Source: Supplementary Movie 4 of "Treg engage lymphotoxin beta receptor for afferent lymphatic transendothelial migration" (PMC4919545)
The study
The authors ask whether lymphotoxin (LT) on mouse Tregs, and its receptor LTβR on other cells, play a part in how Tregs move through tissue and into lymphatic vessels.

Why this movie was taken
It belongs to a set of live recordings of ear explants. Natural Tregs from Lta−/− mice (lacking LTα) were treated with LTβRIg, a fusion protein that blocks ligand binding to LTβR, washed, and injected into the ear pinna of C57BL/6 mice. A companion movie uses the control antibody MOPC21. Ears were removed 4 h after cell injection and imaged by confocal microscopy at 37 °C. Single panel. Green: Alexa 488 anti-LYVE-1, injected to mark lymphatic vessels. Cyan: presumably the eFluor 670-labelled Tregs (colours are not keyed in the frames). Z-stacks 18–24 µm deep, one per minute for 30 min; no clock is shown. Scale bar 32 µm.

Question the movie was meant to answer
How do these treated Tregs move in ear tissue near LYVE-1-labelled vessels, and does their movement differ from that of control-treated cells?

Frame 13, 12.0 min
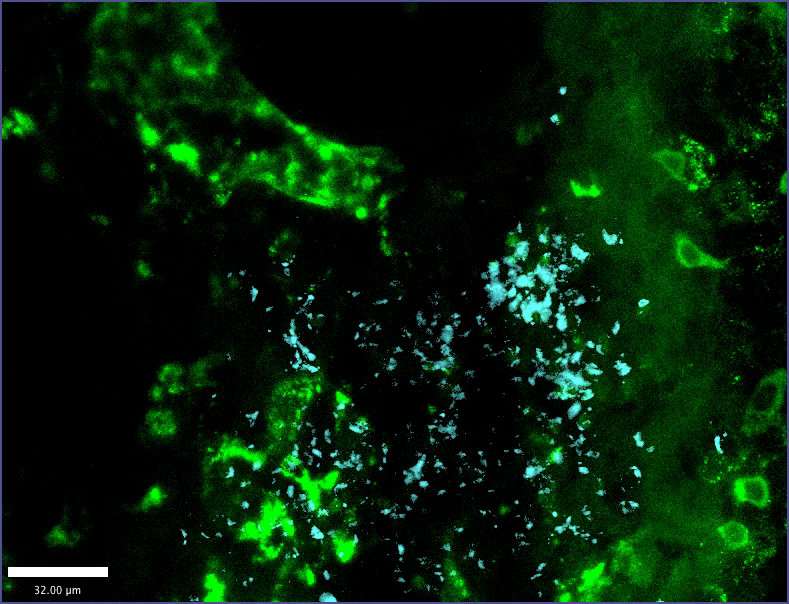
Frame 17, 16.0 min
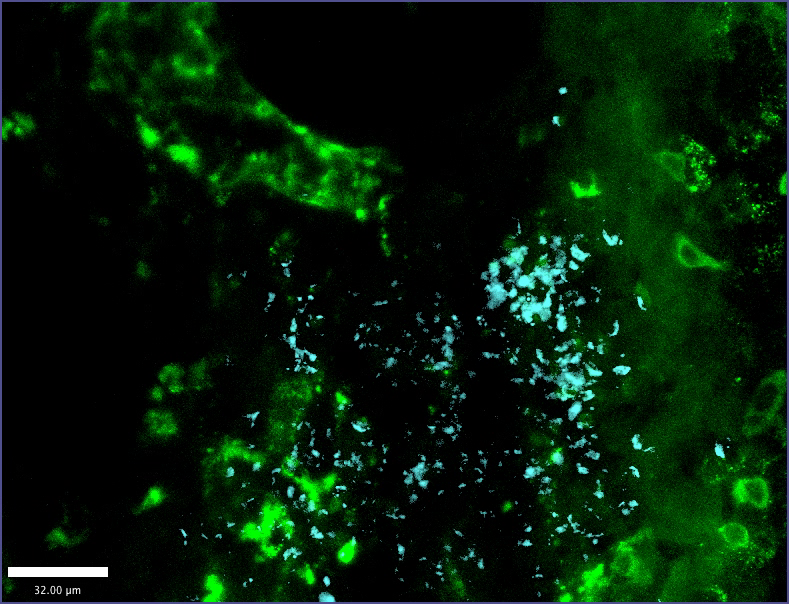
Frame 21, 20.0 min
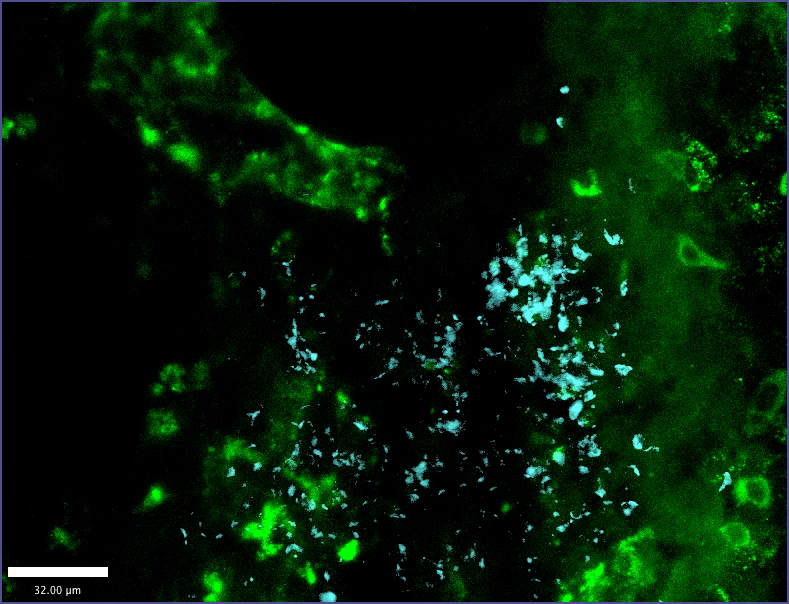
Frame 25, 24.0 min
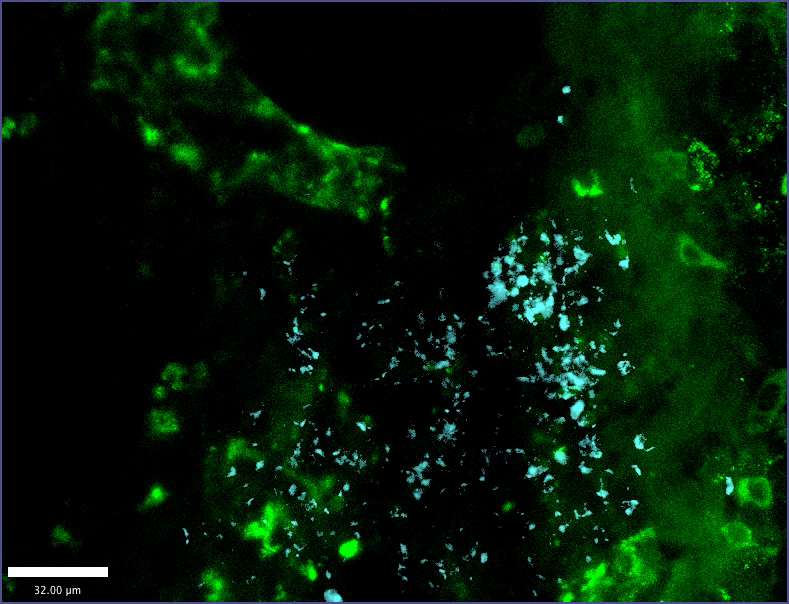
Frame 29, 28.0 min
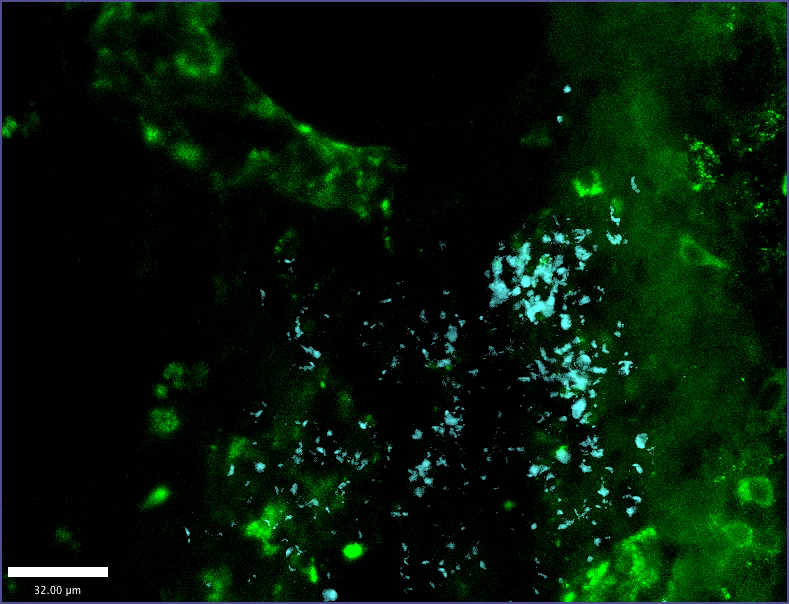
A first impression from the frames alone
A LYVE-1-positive cell appears to reverse polarity and tow Treg label for tens of µm. The notes record a faint LYVE-1-positive body with a Treg-labelled piece attached from the start. The body changes sides of the piece at 12–16 min, then travels about 28 µm with the piece at its rear, fastest at about 4 µm/min at 24–28 min. It passes a stationary Treg without displacing it. Resident LYVE-1-positive dermal macrophages are generally thought of as sessile, so this speed would be notable for one. A more motile phagocyte, or a Treg that has picked up LYVE-1 antibody or membrane, could also do this. If host cells carry Treg label, automated tracking would count them as motile Tregs. In this field that would make up much of the apparent long-range motility.

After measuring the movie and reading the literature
Small green cell drags Treg dye behind it
In one mouse ear explant, one small faint green cell turns round and crawls about 30–37 µm with a fragment of the injected regulatory T cells' dye at its rear; whether it is a host cell carrying the dye or one unevenly labelled T cell cannot be told from the movie.

The decisive tests cannot be run on this file: it is a compressed projection, with no z-stacks, myeloid marker or isotype control. What follows rests on one pair, in one of four movies sharp enough to test.

At the right edge of the injection deposit a faint green body and a small piece of cyan Treg label stay 2.5–7.3 µm apart in 30 of 30 frames, while drift is about 2 µm. The pair first moves down with green mostly ahead. In frames 14–18 green swings from below the cyan to above it, and the pair then travels up: cyan 30 µm net and green 37 µm from frame 13, with steps up to 4.6 µm/min. Green leads in 10 of 10 late windows and 5 of 6 early ones; one early window ran backwards. The pair passes a stationary Treg without moving it. The body is partly hidden in frames 11–15, so its identity through the turn is likely, not proven.

The name given to the body is weaker than the description of its motion. With the cyan it has the visible area of one small leukocyte, and large green cells nearby stay put. Its excess signal ends at 1.23 times the early value, while five structures of similar brightness fall to about 0.34. Movement in depth could mimic this, and only one of the five lies in the same half of the field. Still, 'LYVE-1-positive' is not established.

Two readings remain close. A host leukocyte may carry a Treg fragment at its rear (50%). Or the object is one Treg with bright dye in its uropod (38%), where endo-lysosomes gather in migrating T cells. Three of three other long movers inspected are compact cyan cells without a green front, which favours the first. Against it, displayed cyan is mostly subcellular and the body is slightly bluer than background.

The full event is absent from Movies 3, 5 and 6; Movie 3 holds one non-travelling relative. The paper's pooled plots have no class for double-labelled objects. The pair is one of about three long movers in this field, beside 1,345 pooled tracks, so it cannot by itself alter the paper's conclusion, and the prevalence claim fails.

Transfer of label to host phagocytes is known. This is one candidate example of an ordinary hazard in dye-based tracking, with an unidentified carrier.

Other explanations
1) One unevenly labelled Treg: bright dye in the uropod, green front from autofluorescence or taken-up antibody. 38%. For: body plus cyan is about 35 µm², one lymphocyte; displayed cyan objects are mostly subcellular (median 3.1 µm²); endo-lysosomes gather at the uropod of migrating naive T cells; slight blue excess in the body. Against: 3 of 3 other inspected movers lack a green front.
2) Two cells walking together, Treg behind host cell. 6%. For: separation reaches 7.3 µm and x steps correlate only 0.50. Against: cyan is usually 3–13 µm² and green swings round it; thresholding prevents exclusion.
3) Resident LYVE-1+ dermal macrophage. 4%. Against: small, amoeboid, did not bleach like marked structures; large green cells nearby stay put. Overlaid peritoneal macrophages stayed immotile in ear dermis, only suggestive.
4) Chance overlap at different depths. 1%. Against: 30 of 30 frames together through a turn.
5) Drift, splice or codec artefact for the movement. Under 1%.

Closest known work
Nearest opened: PMC8625408 (by keyword): contents of injected labelled cells are taken up by migrating skin dendritic cells in human explants. Same principle of label transfer; different cells, no track of a carrier. What is left as new is one time-resolved candidate in a Treg tracking movie.
PMC3581585 (opened by keyword): live immunostained mouse ear dermis including LYVE-1-Alexa 488; Fcγ capture of immunocomplexes; overlaid peritoneal macrophages immotile, dendritic cells motile. No towing of transferred-cell dye.
PMC13503823 (opened by keyword): endo-lysosomes at the uropod of migrating naive T cells; supports the one-cell rival, no eFluor dye.
PMC10353338 (abstract only): DiI passes to host cells and inflates graft estimates in zebrafish.
Ten searches found no paper showing this exact event.

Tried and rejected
Prevalence: the claim that such pairs make up much of the long-range motility is not supported. Automatic tracking gave 2 of 158 tracks above 16 µm net in this movie: the second mover (20.3 µm) and one in crowded fragments, unchecked. It missed the pair, joining it to the stationary cell (10.2 µm). Adding the pair by hand makes 1 of 3. The authors' tracks are not available.
Green-sector score: fails as a test, because dense green neighbours raise it (field median 1.90; the pair's broken track also 1.90; second mover 1.59).
Moving-green map: the pair is the clearest long streak in the four sharp movies, but vessel margins and cluster edges also give signal.
Bleaching: only five matches, one in the same half, and movement in depth could raise the body's brightness; it weakens 'LYVE-1-positive' but does not exclude it.
Faint Treg dye in the body: blue excess about 1.5 grey levels, undecided after compression.

